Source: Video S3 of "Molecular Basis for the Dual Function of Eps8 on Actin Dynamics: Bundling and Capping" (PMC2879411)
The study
The authors use purified proteins, electron microscopy, cultured cells and C. elegans to study how the C-terminal region of Eps8 interacts with actin. Eps8 was already known to cap the barbed (growing) ends of actin filaments and to cross-link filaments.

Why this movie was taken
It is one of a set of cell-free bead assays that differ in the capping protein supplied: none, gelsolin, or various Eps8 fragments and mutants. Here it is wild-type Eps8(648–821), fused to GST (150 nM according to the figure legend). Polystyrene beads 2 µm across, coated with N-WASP, are placed in a mix of F-actin, ADF, profilin and Arp2/3 complex. There are no cells and no fluorescent marker; this is a single phase-contrast view (20× objective). Recording began at least 30 min after mixing and covers 20 min. Methods give one image per 30 s, but the file has 99 frames, so the exact interval is unsure. No scale bar or clock is printed; the bead diameter gives an approximate scale.

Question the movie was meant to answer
What do the coated bead and the material around it do over time when this Eps8 fragment is the capping protein supplied?

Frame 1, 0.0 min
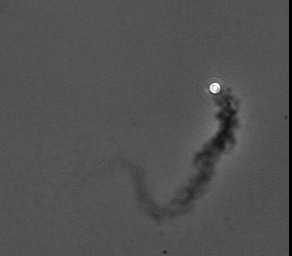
N-WASP on the bead activates Arp2/3 complex, which nucleates new actin branches from the sides of existing filaments. In reconstituted motility of this kind, barbed ends grow against the bead, and the cross-linked network behind it turns that growth into a push. Capping protein stops older barbed ends, so monomers go to new branches at the surface; ADF disassembles aged filaments, and profilin helps recycle the subunits. Here the capper's place is taken by Eps8(648–821), so the movie asks whether this fragment can sustain directed propulsion, and with what kind of network.

At least 30 min after mixing, the bead has already broken symmetry: actin forms a single curved tail on one side, instead of a shell around it. The tail's contrast comes from its actin mass, with no label. It runs for roughly 25 bead diameters, near 50 µm, including a faint thin strand at its far end, and its hook shape probably records a turning path. The network is densest a little behind the bead and fades toward the far, presumably oldest, end, which fits ADF-driven disassembly, although sparser initial assembly or defocus could contribute. Near the bead it is wider than the bead and clumpy, suggesting uneven assembly or bundling. Whether the bead is still moving cannot be judged from one frame.

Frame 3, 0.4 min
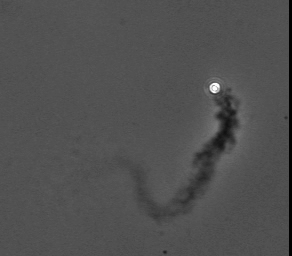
The bead made no measurable advance in this interval, so actin assembly at its surface either produced too little growth to resolve or has paused. It stays within about a fiftieth of its own diameter of where it was, and no new tail appears between it and the dense network. Reported speeds for similar reconstituted particles run from about 0.5 to 2.2 µm/min (PMC3281059), which over 0.4 min should have been visible. If the nominal timing is right, this bead is slower than that or paused, but so short an interval cannot separate slow growth from a brief stall.

The clumps along the tail keep their shapes and spacing, as expected of a cross-linked network that is neither sliding nor being rapidly remodelled. The faint old end does not change beyond frame-to-frame variation, so it does not yet show ADF-driven loss.

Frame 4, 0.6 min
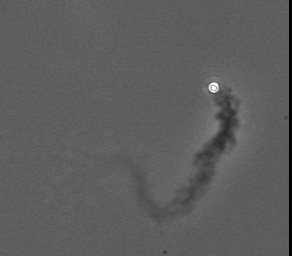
The bead has now probably advanced slightly, hinting that actin assembly at its N-WASP surface is slow rather than stopped. It shifts by about a tenth of its diameter, roughly 0.2 µm, away from the tail, while the clumps behind it stay in place. Barbed-end growth against a stationary, cross-linked network would produce that separation. The shift also continues the tail's turn, as off-centre pushing would, but one step this small could be thermal jitter of a loosely held bead. If sustained, it would be about 1 µm/min on the nominal timing, or 0.4 µm/min if images are 30 s apart. No new dense network is resolved at the bead yet.

The whole tail looks paler, old and new parts together, alongside a brighter background and altered bead optics, so this is not evidence of ADF-driven disassembly.

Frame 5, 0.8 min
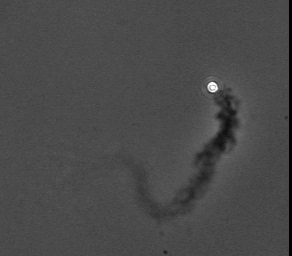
Actin assembly at the bead surface now looks like slow, continuing propulsion. The bead takes a second step of about a tenth of its diameter, roughly 0.2 µm, in nearly the same direction as the last, while the clumps behind it stay in place. Jitter would be less likely to repeat its direction, so this strengthens the case for barbed ends growing against the bead and a stationary network bearing the reaction force, though two steps are still few. At this rate the bead should have moved about a fifth of its diameter during the first 0.4 min, ten times more than it did, so the initial pause was probably real, unless those first images were taken closer together.

Faint, patchy material lies in the widening space between the bead and the dense network. It is probably newly assembled actin, still sparse, but the bead's diffraction rings obscure its density.

The tail's contrast has recovered along its length as the background darkened, confirming that the earlier paling was not actin loss. ADF-driven turnover remains unresolved on this timescale.

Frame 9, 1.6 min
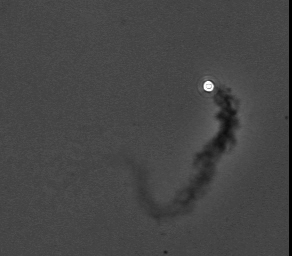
Actin assembly at the N-WASP surface is now clearly driving sustained, directed motion. The bead moves a little over 0.4 of its diameter, roughly 0.85 µm, in small, similar steps along one gently curving path, with no stall or reversal. Thermal jitter would not produce such a run. The speed is about 1 µm/min on the nominal timing, or nearer 0.4 µm/min at 30 s per image. Even steps suggest that filament growth and detachment of filaments from the bead stay roughly balanced, rather than alternating between sticking and release.

The clumps hold their positions, so the older network still acts as the anchor. Darker, patchy network now occupies the zone just vacated behind the bead, supporting its earlier reading as newly assembled actin, although the bead's retreating halo also unmasks what was there. The bead heads well to one side of the dense tail's axis, extending the hook, probably through uneven pushing.

The oldest end looks fainter, but it fluctuates too much to establish ADF-driven loss.

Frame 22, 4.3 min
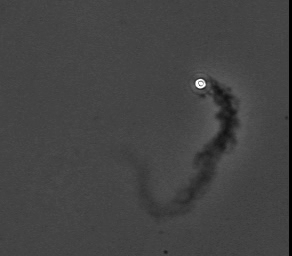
Barbed-end growth at the N-WASP surface keeps pushing the bead, and its push remains one-sided but is now leaving actin on a second side. The bead moves about 0.85 of its diameter, roughly 1.7 µm, without a clear stall. That is near 0.65 µm/min on the nominal timing, or 0.25 at 30 s per image, so the bead has slowed by about 40%. The main tail lengthens behind it as continuous dark network, strongest on the outer side of the turn.

A small dense patch also emerges at the bead's inner flank. It then stays nearly in place while the bead slides past, which suggests anchored actin rather than a bead-bound clump or optical ring. Probably Arp2/3-driven assembly is active there too, giving a ragged two-sided tail with a sparser gap; captured debris is less likely but possible.

The older clumps hold their shape, so Eps8(648–821) is compatible with slow propulsion on a stable network. They and the oldest arm alike lose roughly a tenth of their contrast, a tentative sign of ADF-driven loss along the whole older tail rather than only at its end.

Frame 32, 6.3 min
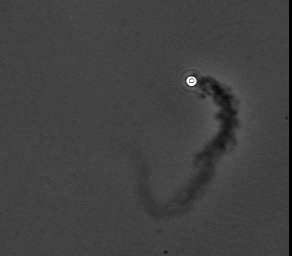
Barbed-end growth at the N-WASP surface keeps the bead moving without a stall, and the new network is now resolved as an open, uneven mesh. The bead advances about 0.9 of its diameter, roughly 1.8 µm, or 0.9 µm/min on the nominal timing and nearer 0.35 at 30 s per image. The slowdown was therefore not lasting; the rate fluctuates modestly.

The inner patch has stayed put while the bead left it behind, and thin strands now join it to the outer band across paler gaps. This favours anchored actin over captured debris. Patchy Arp2/3-driven nucleation could leave these gaps, as could filaments gathered into bundles, perhaps by Eps8; phase contrast cannot separate them. The outer band remains denser and the path keeps curving toward the inner side, consistent with a stronger outer push.

The main clumps remain stationary. The thin strand at the tip of the oldest arm, by contrast, has faded nearly to background and the end that remains has bent inward by a fraction of a bead diameter, while the thicker part of the arm barely changes. Loss of filaments could both thin and loosen this outermost end, which tentatively fits ADF, although a strand this faint is easily lost in noise.

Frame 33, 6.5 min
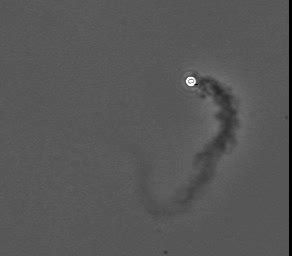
Actin assembly at the N-WASP surface probably continues at its usual slow pace. The bead shifts by a little under a tenth of its diameter, between 0.1 and 0.2 µm, away from the tail and slightly toward the inside of the turn. Taken alone, such a step is close to the limit of what can be resolved, but its size and direction fit the earlier run, so there is no sign of a stall or of the bead breaking loose.

The inner patch, its thin connecting strands and the older clumps hold their positions, as expected if the cross-linked network stays anchored while barbed ends grow at the bead.

The entire tail looks paler at once as the background brightens, so the fainter oldest arm adds nothing to the case for ADF-driven loss. The sharp dark dash at the bead's rear edge is probably an image artefact rather than a new actin bundle.

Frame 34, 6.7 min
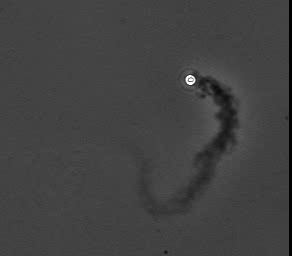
Actin assembly at the N-WASP surface is still displacing the bead, which moves roughly 0.15 of its diameter, about 0.3 µm, while the inner patch and older clumps stay put. The step is a little larger than most and points toward the outer side of the turn, whereas the last one leaned inward. Brief changes in which filaments push or hold could cause such a wobble, but so could jitter or error in locating the bead, so one step does not show that propulsion has sped up or that the path is straightening.

The strands linking the inner patch to the outer band persist with the same gaps, supporting an anchored, open mesh. They look sharper because contrast has risen throughout the tail. The oldest arm has regained visibility too, which weakens my earlier tentative case for ADF-driven loss there. The dark dash beside the bead has vanished without leaving any structure in the network, confirming that it was probably an artefact.

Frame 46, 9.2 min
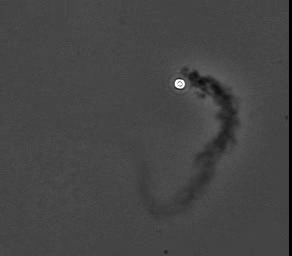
Barbed-end growth at the N-WASP surface keeps pushing the bead at about its usual speed, but the push has become more lopsided and is now turning the bead sharply. The bead moves about 1.1 diameters, roughly 2.2 µm (0.9 µm/min nominally, or nearer 0.35 at 30 s per image). It first drifts slightly outward, then swings steadily toward the inside of the hook. The last outward step was therefore probably real steering rather than jitter.

Two new dense clumps have emerged at the outer flank and stay put while the bead moves away from them, with no matching clump on the inner side. Probably Arp2/3-driven branching is now concentrated on the outer flank, although filaments holding the inner side back could also turn the bead. The lumpiness suggests that assembly or release comes in patches.

The inner patch and older clumps remain anchored. The previously dense clumps, the middle tail and the oldest arm all become paler by a similar fraction, roughly 10–15%, while the newest clumps stay dark. A loss spread along the whole older network, and not confined to its far end, fits ADF acting on aged filaments everywhere, though focus could contribute.

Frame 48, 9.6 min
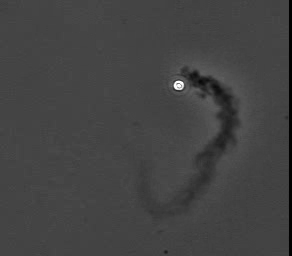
Actin assembly at the N-WASP surface keeps driving the bead into its sharp inward turn. The bead moves a little under 0.2 of its diameter, roughly 0.35 µm (about 0.9 µm/min nominally, or nearer 0.35 at 30 s per image), in two small steps in much the same direction, so the turn is not slowing it measurably.

The newest outer clump stays in place and now lies almost directly behind the bead along its line of travel. What was the outer flank has thus become the working rear, as expected if growth against that clump supplies most of the push. Its clearer outline probably reflects the bead's halo moving away rather than added actin. A pale gap persists between the bead and the end of the older dense band, where little assembly or anchoring is visible, though filaments too sparse to see could still tether the bead there.

The inner patch and older clumps remain anchored. The oldest arm looks more diffuse, but it fluctuates too much to add to the case for ADF-driven loss.

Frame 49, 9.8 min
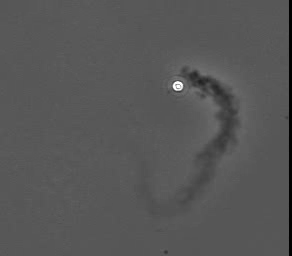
Actin assembly at the N-WASP surface probably continues at its usual pace. The bead shifts by about a tenth of its diameter, roughly 0.2 µm, away from the tail and still toward the inside of the hook, while the outer clumps, inner patch and older network stay put. A step this small is near the limit of resolution, but it fits the preceding run and gives no sign of a stall or release.

The bead now heads away from a point between the newest outer clump and the end of the older dense band, rather than straight away from that clump. My suggestion that growth against the clump supplies most of the push is therefore less secure: sparse filaments in the pale gap may push too, though error in locating the bead could account for the difference.

The whole tail pales together as the background brightens, so the fainter oldest arm is not evidence of ADF-driven loss.

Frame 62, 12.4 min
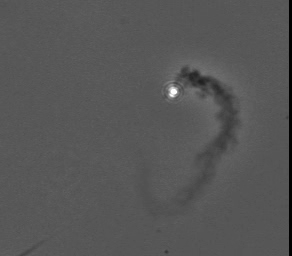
Barbed-end growth at the N-WASP surface keeps the bead turning into the hook, but more slowly. It moves about 0.75 of its diameter, roughly 1.5 µm (0.6 µm/min nominally, or nearer 0.25 at 30 s per image), slowest in the middle of the interval but without a clear stall. A small dark speck appears just ahead of the bead as it slows, keeps about a bead diameter ahead at first, then stays in place until the bead's diffraction rings cover it. The speck might add drag or be caught by the bead, but fewer growing ends or stronger tethering could slow it too, and the rate has fluctuated like this before.

Faint dark network now reaches from the newest outer clump toward the bead, while the gap on the inner side stays pale. The bead's path points back close to that clump, so my earlier idea that most of the push comes from there regains support, though the retreating halo may have unmasked some of this material.

The bead's diffraction pattern changes much more than the tail's sharpness, so the bead has probably shifted in height, perhaps because the push is partly vertical. The clumps stay anchored. The older dense tail loses about a tenth of its contrast while the newest clump darkens, which fits ADF-driven loss from aged network. A straight fibre, perhaps an actin bundle, drifts in and partly out again far from the bead.

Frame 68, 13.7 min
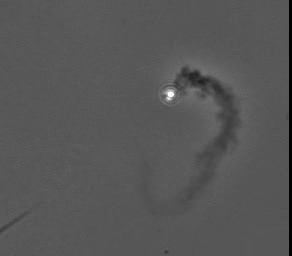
Barbed-end growth at the N-WASP surface keeps pushing the bead around the hook, and its pace has partly recovered. The bead moves about 0.4 of its diameter, roughly 0.8 µm (about 0.7 µm/min nominally, nearer 0.25 at 30 s per image). It creeps at first and covers more ground in the second half, so the recent slowing was probably a fluctuation rather than the start of a stall. Its heading hardly changes, so the curve pauses while the bead travels on toward the inside of the hook.

The outer clump is now joined to the bead's rear by a darker, continuous strand, and a second, fainter patch has appeared on the inner side, with a paler gap between them. My view that the inner side lacked assembly was therefore too strong: actin probably forms there too, only more sparsely, though the bead's retreating halo could also unmask it. Actin on both sides would help balance the push and fits the lack of further turning.

The older clumps remain anchored, and the oldest arm shows no clear further loss. The straight fibre far from the bead withdraws almost from view and then drifts back, with no visible link to this tail.

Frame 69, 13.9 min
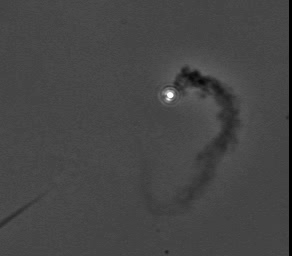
Actin assembly at the N-WASP surface probably continues at its slow pace. The bead shifts by about a tenth of its diameter, roughly 0.2 µm, further into the inside of the hook, while the outer clump and older network stay put. The step is close to the limit of resolution, but it continues the recent run and shows no stall or release.

The outer strand and the fainter inner patch hold their positions, with the pale gap still between them, as the bead edges away. This favours anchored actin on both sides over an effect of the bead's halo, although the network's darkening throughout is a contrast change, not added filament.

The distant fibre now reaches several micrometres further into view and has shifted slightly sideways. Drift of an unattached fibre, perhaps with a change in tilt, explains this better than filament growth. The oldest arm gives no new evidence of ADF-driven loss.

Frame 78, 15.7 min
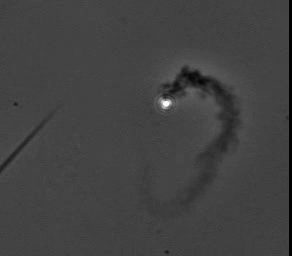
Barbed-end growth at the N-WASP surface keeps pushing the bead, and the push has again become lopsided, turning the bead more sharply into the hook. The bead moves about 0.9 of its diameter, roughly 1.8 µm (1.0 µm/min nominally, nearer 0.4 at 30 s per image). It keeps its usual pace at first, then reaches its fastest of the movie so far, covering about half the distance in the last third while its heading swings inward by some 40–50 degrees.

As the bead leaves, a new dense clump emerges at its outer rear and stays put, set off by a notch from the earlier outer clumps. Those also appeared during a sharp inward turn, so assembly or release probably comes in bursts concentrated on the outer flank; local loss of tethering could contribute. The strand behind the bead is darker, partly because the bead's halo has withdrawn.

The distant fibre swings and drifts while the tail stays fixed, confirming that the fibre is free and the network anchored. The older tail and its far arm keep the same contrast through this interval, so ADF-driven loss is too slow to measure here.

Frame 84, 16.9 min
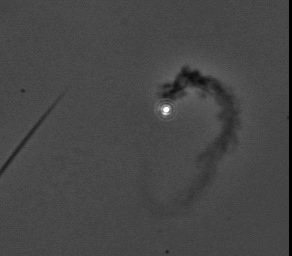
Barbed-end growth at the N-WASP surface is pushing the bead steadily and more evenly, so the sharp inward turn has given way to a nearly straight run. The bead moves about 0.65 of its diameter, roughly 1.3 µm (1.1 µm/min nominally, or nearer 0.45 at 30 s per image), in similar steps without a stall. That is at the fast end of its range, but it has eased from the burst during the turn, so there is no lasting speed-up.

Dark network now spans the bead's rear, with faint material extending to the outer flank beyond the newest clump. More balanced assembly across the rear, or more even tethering, would explain the straighter path, though the bead's retreating halo probably unmasks part of this network. The pale zone next to the bead may hide sparse new filaments.

The older clumps stay anchored while the free fibre keeps tilting. The oldest arm is now barely visible although new network remains dark, which fits ADF-driven loss, but the older dense tail is paler by about a tenth as well and lower contrast in this frame exaggerates both.

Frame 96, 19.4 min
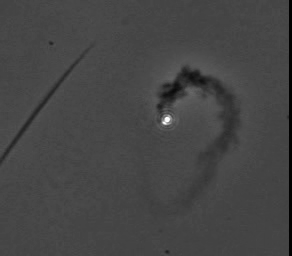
Barbed-end growth at the N-WASP surface keeps pushing the bead, but assembly or retention of network is uneven again. The bead moves a little over one diameter, roughly 2.1 µm (0.9 µm/min nominally, nearer 0.35 at 30 s per image), on a path that leans gently inward and then back outward. A small dense clump emerges at its outer rear and stays put as the bead leaves, while network inward of it is sparser. The even network I described last time was therefore brief. A clump without a sharp turn means that local density alone does not set the push; filament tethering may offset it.

The free fibre and a distant speck shift by nearly the same amount, probably carried by flow, so the fibre's apparent lengthening is not growth. The bead moves roughly against that drift and the tail stays fixed, so flow cannot explain the propulsion.

The older dense tail loses only about 5% of its contrast and the far arm shows no clear change, while the newest clumps keep darkening. This fits slow ADF-driven loss from aged network, but adds little to the case.

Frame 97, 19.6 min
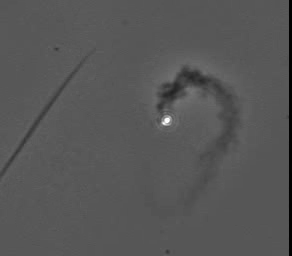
Actin assembly at the N-WASP surface probably continues. The bead shifts by less than a tenth of its diameter, roughly 0.15 µm, away from its newest clump and along its recent path, while the clumps stay put. A step this small is near the limit of resolution, but it shows no sign of a stall or release.

The free fibre and distant speck have drifted more than a micrometre, now partly in the bead's direction of travel. My argument that the bead moves against the flow therefore does not hold for this step. Still, the bead shifts far less than they do and does not speed up as the drift changes, so growth against the anchored network remains the better explanation.

The whole tail pales together as the background brightens, which adds nothing to the case for ADF-driven loss. Overall, propulsion has lasted throughout with Eps8(648–821) present, though this movie alone cannot show that its capping activity is required.

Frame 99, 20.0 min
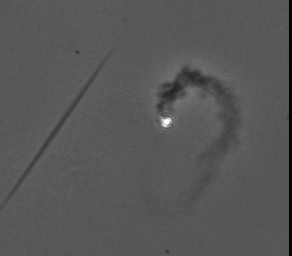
Actin assembly at the N-WASP surface still pushes the bead at the end of the movie, perhaps a little more slowly. The bead advances about 0.1–0.15 of its diameter, roughly 0.25 µm (0.6 µm/min nominally, or nearer 0.25 at 30 s per image), along its recent path with at most a slight outward lean, while the newest outer clump and older network stay put. Two steps are too few to call a real slowing, because the pace has dipped like this before and recovered.

The free fibre and speck are carried about 4 µm toward the tail, mostly across the bead's line of travel and mostly in the first half. The bead does not follow that drift, and if anything covers more ground once it slows. This restores the argument that flow does not drive the bead, which I weakened last time, and favours growth against the anchored network.

The bead's optics change again, and the oldest arm stays faint without clear further loss, so ADF-driven turnover remains probable rather than shown.

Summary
N-WASP on the bead activates Arp2/3 complex, so branched actin assembles at its surface and barbed-end growth against an anchored network pushes the bead. At 0.0 min the bead already has a long, hooked, one-sided tail. After a brief initial pause it travels about eight diameters over 20 min, roughly 16 µm: about 0.8 µm/min nominally, or 0.3 if images are 30 s apart. Its pace fluctuates about twofold without a lasting stall.

By 4.3 min new network follows the bead, with a patch left at its inner flank. By 9.6 min outer clumps mark a sharper inward turn. Progress slows around 10–12 min, while a small speck lies in the bead's way, then recovers to its fastest near 15.5 min. By 20.0 min the bead has turned a little over a quarter circle, leaving a dense, clumpy arc.

The older network fades while new network forms. Compared at matched exposure, the early dense clumps, middle tail and old arm all lose about half their contrast between 0.8 and 19.4 min, while a stationary speck dims far less. This makes disassembly along the whole aged tail likely; ADF is the probable cause, and slight defocus could contribute.

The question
With Eps8(648–821) supplied, the bead keeps moving and builds a polarized, lumpy tail that stays anchored while it thins. The movie answers this clearly for one bead: the frames at 0.0, 4.3, 9.6, 13.9 and 20.0 min show the advance. At the end, free objects drift without carrying the bead, which argues against flow.

The companion movies, one bead each, indicate what Eps8 contributes. Without a capper, and with either mutant lacking capping, the bead hardly moves and carries long fibres, some looped. Looping bundles at low capping protein have been seen in a similar assay (PMC3281059). With gelsolin the bead covers about 30 diameters behind a smooth tail, and with the bundling mutant about 16. Capping is thus probably what permits motion here, as minimal capping protein speeds N-WASP beads elsewhere (PMC4506460). More beads are needed, and absolute speed remains uncertain.

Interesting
1. Tail thinning along its length. Old parts fade by similar fractions instead of eroding only from the far end. In other actin networks, net disassembly also thins the network throughout (PMC6417862). The thin outer tip fades early and what remains bends inward, mostly by about 7 min, perhaps as it softens. I am confident of the fading, less of its cause. Labelled actin, focal stacks and varied ADF would test this.

2. Persistent turning with outer clumps. The path curves mostly inward, and clumps repeatedly form on the outer flank. The tail is lumpier, and the bead slower, than with the bundling mutant, so Eps8 bundling might make release patchy. A lasting asymmetry in N-WASP or tethering could cause the turn, but a clump also formed on a nearly straight stretch. Labelled N-WASP, bead-rotation markers and many tracks would help.

3. A long, straight free fibre. It enters at about 10.5 min and finally spans at least 30 µm. It may be a stiff actin bundle, but a broadly similar, out-of-focus straight fibre also drifts at the edge of the bundling-mutant movie, so Eps8 bundling may not be needed to form one. Contamination is possible. Fluorescent phalloidin and labelled Eps8 could tell.

